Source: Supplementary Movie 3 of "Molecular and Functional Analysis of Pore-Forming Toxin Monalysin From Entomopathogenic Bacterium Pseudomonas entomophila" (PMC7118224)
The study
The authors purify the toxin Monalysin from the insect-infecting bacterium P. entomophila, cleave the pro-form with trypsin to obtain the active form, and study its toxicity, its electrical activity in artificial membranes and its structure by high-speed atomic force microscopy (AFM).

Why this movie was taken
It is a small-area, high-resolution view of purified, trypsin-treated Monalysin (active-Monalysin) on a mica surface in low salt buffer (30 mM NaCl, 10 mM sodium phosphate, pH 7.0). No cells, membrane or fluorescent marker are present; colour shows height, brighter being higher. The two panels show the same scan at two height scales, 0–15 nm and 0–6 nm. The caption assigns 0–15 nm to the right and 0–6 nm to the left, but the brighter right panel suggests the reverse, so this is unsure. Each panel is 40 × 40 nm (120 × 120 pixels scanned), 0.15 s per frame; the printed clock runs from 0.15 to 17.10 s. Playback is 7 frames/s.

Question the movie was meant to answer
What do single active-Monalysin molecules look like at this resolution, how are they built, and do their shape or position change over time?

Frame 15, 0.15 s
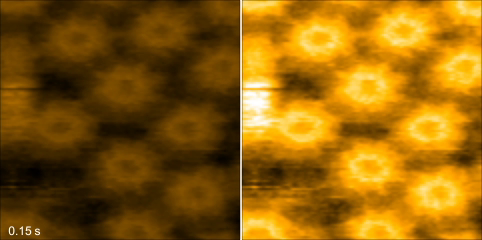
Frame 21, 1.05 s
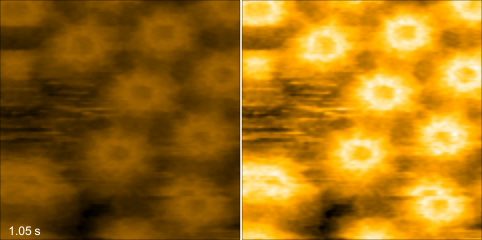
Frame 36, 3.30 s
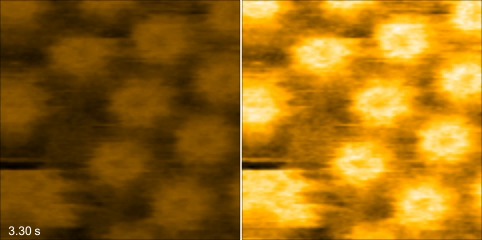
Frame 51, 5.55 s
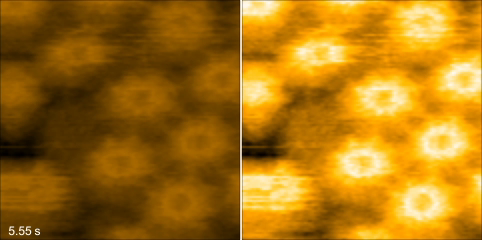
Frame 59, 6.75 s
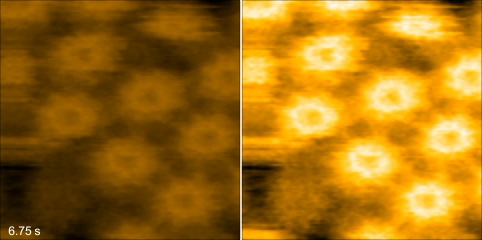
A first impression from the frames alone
Rim beading favours eightfold rather than the expected ninefold symmetry. Seen: rims look beaded and outer margins look spiky or gear-like in the sharper frames (for example 60, 69 and 124). The pooled analysis in my summary found eightfold repetition stronger than sevenfold or ninefold, with a fairly constant orientation between frames. Established: the double disk was described as two nine-subunit rings. Inference: cleaved rings might include eight-subunit assemblies, or one subunit might be lost or hidden. A strong alternative is the square scan grid and its interpolation, which favour fourfold and eightfold harmonics fixed to the image axes. Constant orientation cannot by itself tell slow ring rotation from such an artefact.

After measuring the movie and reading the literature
Toxin rings really have eight parts
The ring-shaped toxin molecules in this movie show eight repeated parts and not nine, and the paper that published the movie already says so.

Monalysin is an insect-gut toxin that forms rings. The crystal form of the recombinant precursor was described as two stacked nine-subunit discs, so an eightfold rim looked surprising to the first reader, who also feared a scan-grid artefact.

The eightfold rim is real. I tracked rings in frames 15-128 and averaged each in its own position. In the bright crest, eightfold repetition is the strongest of harmonics seven to twelve in 9 of 9 tracks and beats phase randomisation in 8 of 9; the best-held ring shows eight spikes in its plain average. Tracks include restarts, so they are fewer than nine molecules. Some measurements are weaker: the shortest track fails, lower harmonics (three or five) exceed eight in the crest of a few tracks, and in single frames eight does not always beat seven.

The reader's refutation tests were run. Rings in the same frames point in different directions, by up to about 17 degrees of a 45-degree period, so the pattern is tied neither to the scan axes nor to a shared tip shape. Rings are stretched along the fast-scan direction, but a stretch mixes nine with seven and eleven. Simulated nine-subunit rings, whole or missing one subunit, never peaked at eight. A separate pro-form recording with finer pixels is eightfold in 12 of 13 tracks. The single molecule in lipid is ambiguous to my analysis, although the paper numbers eight there, and the salt-buffer movie does not resolve rims.

Octamers are therefore the best explanation for the rings counted. That one bump is one subunit is inferred, supported by the authors' mass peak near an 8-mer. A rotated scan, another tip or electron microscopy could not be tried here.

This is the paper's own headline result. Abstract and results state an octamer, contrast it with the crystal nonamer, and Fig. 4K numbers eight subunits. A later modelling paper repeats the difference. What is added is only a quantitative check.

Two leads were not found in the passages searched. Three tracks turn by 13-21 degrees while two hold still. The eightfold pattern also has a handed offset between radii, significant in 7 of 9 active tracks and of opposite sign in 12 of 13 pro-form tracks; unhanded simulated rings do not give it, but the full profiles differ in more than sign. Rings lying one face up would explain it; tip, depth and mirrored export remain untested.

Score low: confirmed, correctly read, already published with the movie.

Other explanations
1. Grid or interpolation artefact. For: the grid could favour four- and eightfold harmonics. Against: phases differ in the same frame; 12 of 13 tracks agree at another pixel size; simulated smooth rings show no consistent k=8. About 0.02.
2. Nonamer distorted by the scan. For: stretch of about 1.2-1.4x is real. Against: stretch mixes 9 with 7 and 11, not 8; 0 simulated 9-fold rings peaked at 8. About 0.02.
3. Nonamer with one subunit lost. For: some low harmonics are present in real rings. Against: simulated 9-minus-1 rings peak at 7 or 9, never 8, with k=3-4 far above k=8. About 0.02.
4. Tip shape copied onto every ring. For: one shared tip. Against: phases differ between rings. About 0.01.
5. Neighbour contacts. For: in the uncorrected outer band k=6 exceeds k=8 in tracks 3, 6 and 8. Against: in the crest, far from neighbours 11.4 nm away, k=8 exceeds k=6 in 9 of 9, barely in track 5. About 0.01.
6. A minority of other stoichiometries. For: track 8 has k=9 highest of k=7-12 in the uncorrected outer band. Against: it is the shortest and weakest track. Not excluded.

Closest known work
PMC7118224 (source, opened in passages): same movie, same claim of eight; it numbers bumps on an average, while here the count is measured and tested. Nothing biological is left as new in the count.
PMC10717842 (opened in passages): models Monalysin placement on mica; states the experiment saw an octamer while its model, from 4MJT, is a nonamer; predicts two stable placements with one favoured.
Leone et al. 2015 (double nonamer of recombinant pro-form): not found openly licensed; known only through the source.
PMC9724662 (not opened, search only): homo-octameric pores of another toxin.
PMC3182943 (not opened, search only): first Monalysin report.

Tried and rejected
- Grid, stretch, tip and neighbour artefacts: rejected by ring-specific phases, stretch correction and simulations.
- Nonamer missing one subunit: simulated and rejected.
- Strict constant orientation: rejected for tracks 0, 1 and 6.
- Movie 9 as support for eight in the membrane: not adopted, harmonics mixed.
- Movie 2 as a control: unresolved.
- Twist as a plain reversal between movies: weakened by the full profiles.
- A guessed PMC id for Leone et al. opened an unrelated paper and was discarded.
- Supplement images: could not be opened.

